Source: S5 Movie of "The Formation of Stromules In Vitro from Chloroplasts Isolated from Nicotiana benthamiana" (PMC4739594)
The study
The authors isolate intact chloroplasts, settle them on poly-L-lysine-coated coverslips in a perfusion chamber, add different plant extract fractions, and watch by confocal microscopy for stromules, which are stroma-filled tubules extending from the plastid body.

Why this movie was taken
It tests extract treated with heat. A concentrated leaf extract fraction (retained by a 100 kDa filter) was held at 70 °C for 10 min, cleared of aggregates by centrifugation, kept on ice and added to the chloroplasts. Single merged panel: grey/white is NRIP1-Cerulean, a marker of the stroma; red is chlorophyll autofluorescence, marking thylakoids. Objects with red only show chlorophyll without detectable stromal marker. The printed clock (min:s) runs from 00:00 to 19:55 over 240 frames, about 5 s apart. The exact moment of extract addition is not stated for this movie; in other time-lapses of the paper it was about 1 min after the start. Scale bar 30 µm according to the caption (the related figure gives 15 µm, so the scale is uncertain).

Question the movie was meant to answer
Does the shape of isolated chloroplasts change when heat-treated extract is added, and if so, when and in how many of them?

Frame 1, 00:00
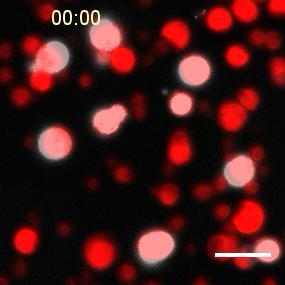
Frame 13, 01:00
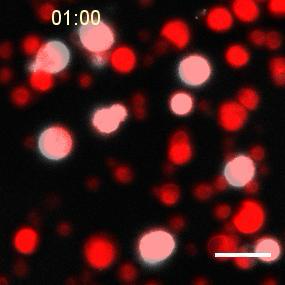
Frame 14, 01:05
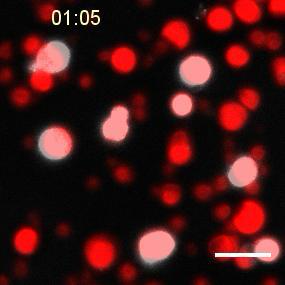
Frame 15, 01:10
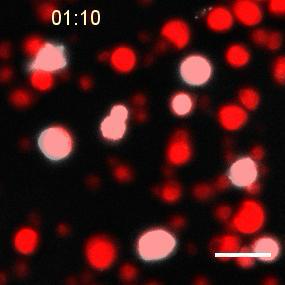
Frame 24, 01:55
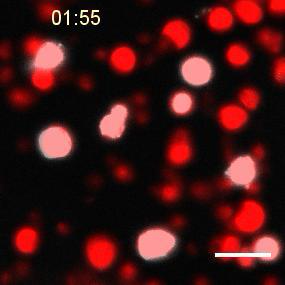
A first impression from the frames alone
Stromal crescents collapse, then re-form on about the same side of each plastid. Seen: at the start each of these plastids has its chlorophyll-free stroma on a particular side (upper-right flank of the upper-left plastid, left of the left-hand one, left to lower-left of the right-hand one, lower-left of the upper round one). These crescents thin or vanish around frames 15-24. By the end, crescents are back on roughly the same flanks, although two of these plastids were shifted by the disturbance. The sides differ between plastids, so flow, gravity or shared focus drift does not easily explain it. Inference: the thylakoids may be tethered to the envelope on one side, so stroma always collects at the free side. That would be a structural polarity that survives shrinkage. The notes describe the crescents but not this memory.

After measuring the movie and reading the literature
Shrunken chloroplasts refill on nearly the same side
In one movie, four of five measurable isolated chloroplasts that shrank when an extract was added later showed their pigment-free pocket of fluid within about 11 degrees of its starting side, but only two had really lost the pocket, and why it returns there was not tested.

The cause is untested. The movie has no depth stack or envelope marker, and my outline test, though it detects a 30-degree turn in one crescent-free plastid, cannot show whether the round crescent-bearing ones rolled. The full cycle was also not repeated: 0 of 2 other movies opened show it.

What is seen: isolated chloroplasts in this field often hold their thylakoids off-centre, leaving a grey crescent of stroma. At frames 13-15 the field is disturbed and several plastids become smaller and angular. The crescent fraction falls in five of five measurable plastids and has recovered or grown by the end. Four of five end within 3-11 degrees of their starting side and the fifth 31 degrees away. Channel misregistration is excluded, and a relative threshold gives the same answer.

Several measurements narrow this. Only two of five, upper and right, really lose the crescent; the other three keep a remnant, so their 'memory' is continuity. While upper was collapsed its small stromal offset wandered up to 72 degrees before returning. The sides are not very diverse: three crescents start within 8 degrees of one another, and swapping end angles gives p = 0.05 with all five plastids and 0.25 without the upper-left one. After drift correction the envelope clearly retracts on the crescent side alone in two of five (right and bottom); upper shrinks on both sides and left hardly moves. That weakens my earlier edge argument, which was uncorrected.

The simplest account, inferred, is an off-centre thylakoid mass in a plastid that mostly stays put on poly-L-lysine, losing and regaining volume where there is room. A molecular tether would look the same, and a shared direction is not excluded. In S6 one plastid keeps its cap side through a partial shrink, but another gains a crescent that swings about 50 degrees and becomes concentric. In S4 the one crescent does not return.

The source paper's Fig 4A-B shows this field before and after, with same-side crescents but no comment, and the text says chloroplasts largely stayed spherical. By eye, Fig 4C-D shows four caps facing different ways, each kept. The nearest other paper opened describes balloon-like chloroplasts under envelope stress, without a refill cycle. What remains new is small: the hidden collapse and two plastids that recovered their side after nearly losing the crescent.

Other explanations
1. Specific thylakoid-envelope tether opposite the crescent (first reader), about 15%. For: upper and right recover their side after near-complete loss. Against: no envelope marker, z-stack or second cycle; upper's offset direction wandered up to 72 deg while collapsed; bottom ends 31 deg away. The images do not separate it from passive persistence.
2. A shared direction (tilt, earlier flow, settling) sets the side, about 15%. For: 3 of 5 start within 8 deg, and the permutation test loses support without upper-left (p = 0.25). Against: upper-left is opposite; Fig 4C-D shows four caps facing different ways, each kept, by eye; displacement at extract addition was rightward or lower-right in mid and right.
3. Focus, bleaching or clipping makes the cycle, about 5%. For: mild late defocus, clipped channels, upper-left area never recovers. Against: abrupt onset, angular outlines, same result with relative threshold.
4. Channel misregistration: rejected.

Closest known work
Nearest: PMC4739594 (opened), the source paper; Fig 4A-B already displays same-side crescents in this field. Left as new: the collapse between the panels, its timing, and the measured angles.
PMC4848304 (opened at passages): 'balloon-like' swollen chloroplasts with enlarged stromal area under envelope or hypotonic stress. Same: stroma-enlarged chloroplasts. Differs: snapshots in tissue, no shrink-refill cycle or side.
PMC5245824 (opened at passages): balloon structures at chloroplast edges in vipp1 mutants; static EM.
PMC4686732 (opened at passages): hypotonic shock yields swollen thylakoid blebs; different compartment.
PMC3386975 (opened at passages): MSL2/MSL3 channels and plastid volume; no side.
PMC8107281 (opened at passages): envelope staining of isolated chloroplasts; no volume cycle in passages returned.
PMC4292175 (abstract only): Chlamydomonas envelope invaginations near thylakoid tips; no osmotic test.

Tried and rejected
Withdrawn from my first version: 'the opposite envelope edge stays within about 2 px', used as general evidence. After drift correction one-sided retraction is clear in only 2 of 5 plastids (a check against). The statement that plastids do not roll is now labelled untested: the outline test detects mid's 30 deg turn but is not decisive for the round ones.
Also dropped: first tracking pass lost 'small' (redone); bottom-right plastid merges with the scale bar and loses its stroma at frames 202-203; a top-edge plastid leaves at frame 14. Chlorophyll edge of 'right' and far edge of 'upper-left' are contaminated by red or merged neighbours. The first S4/S6 tracker found wrong or merged objects; S6 was redone with hand-placed tracks and S4 judged by eye. S1-S3 not opened: captions describe stromules, not extract addition.

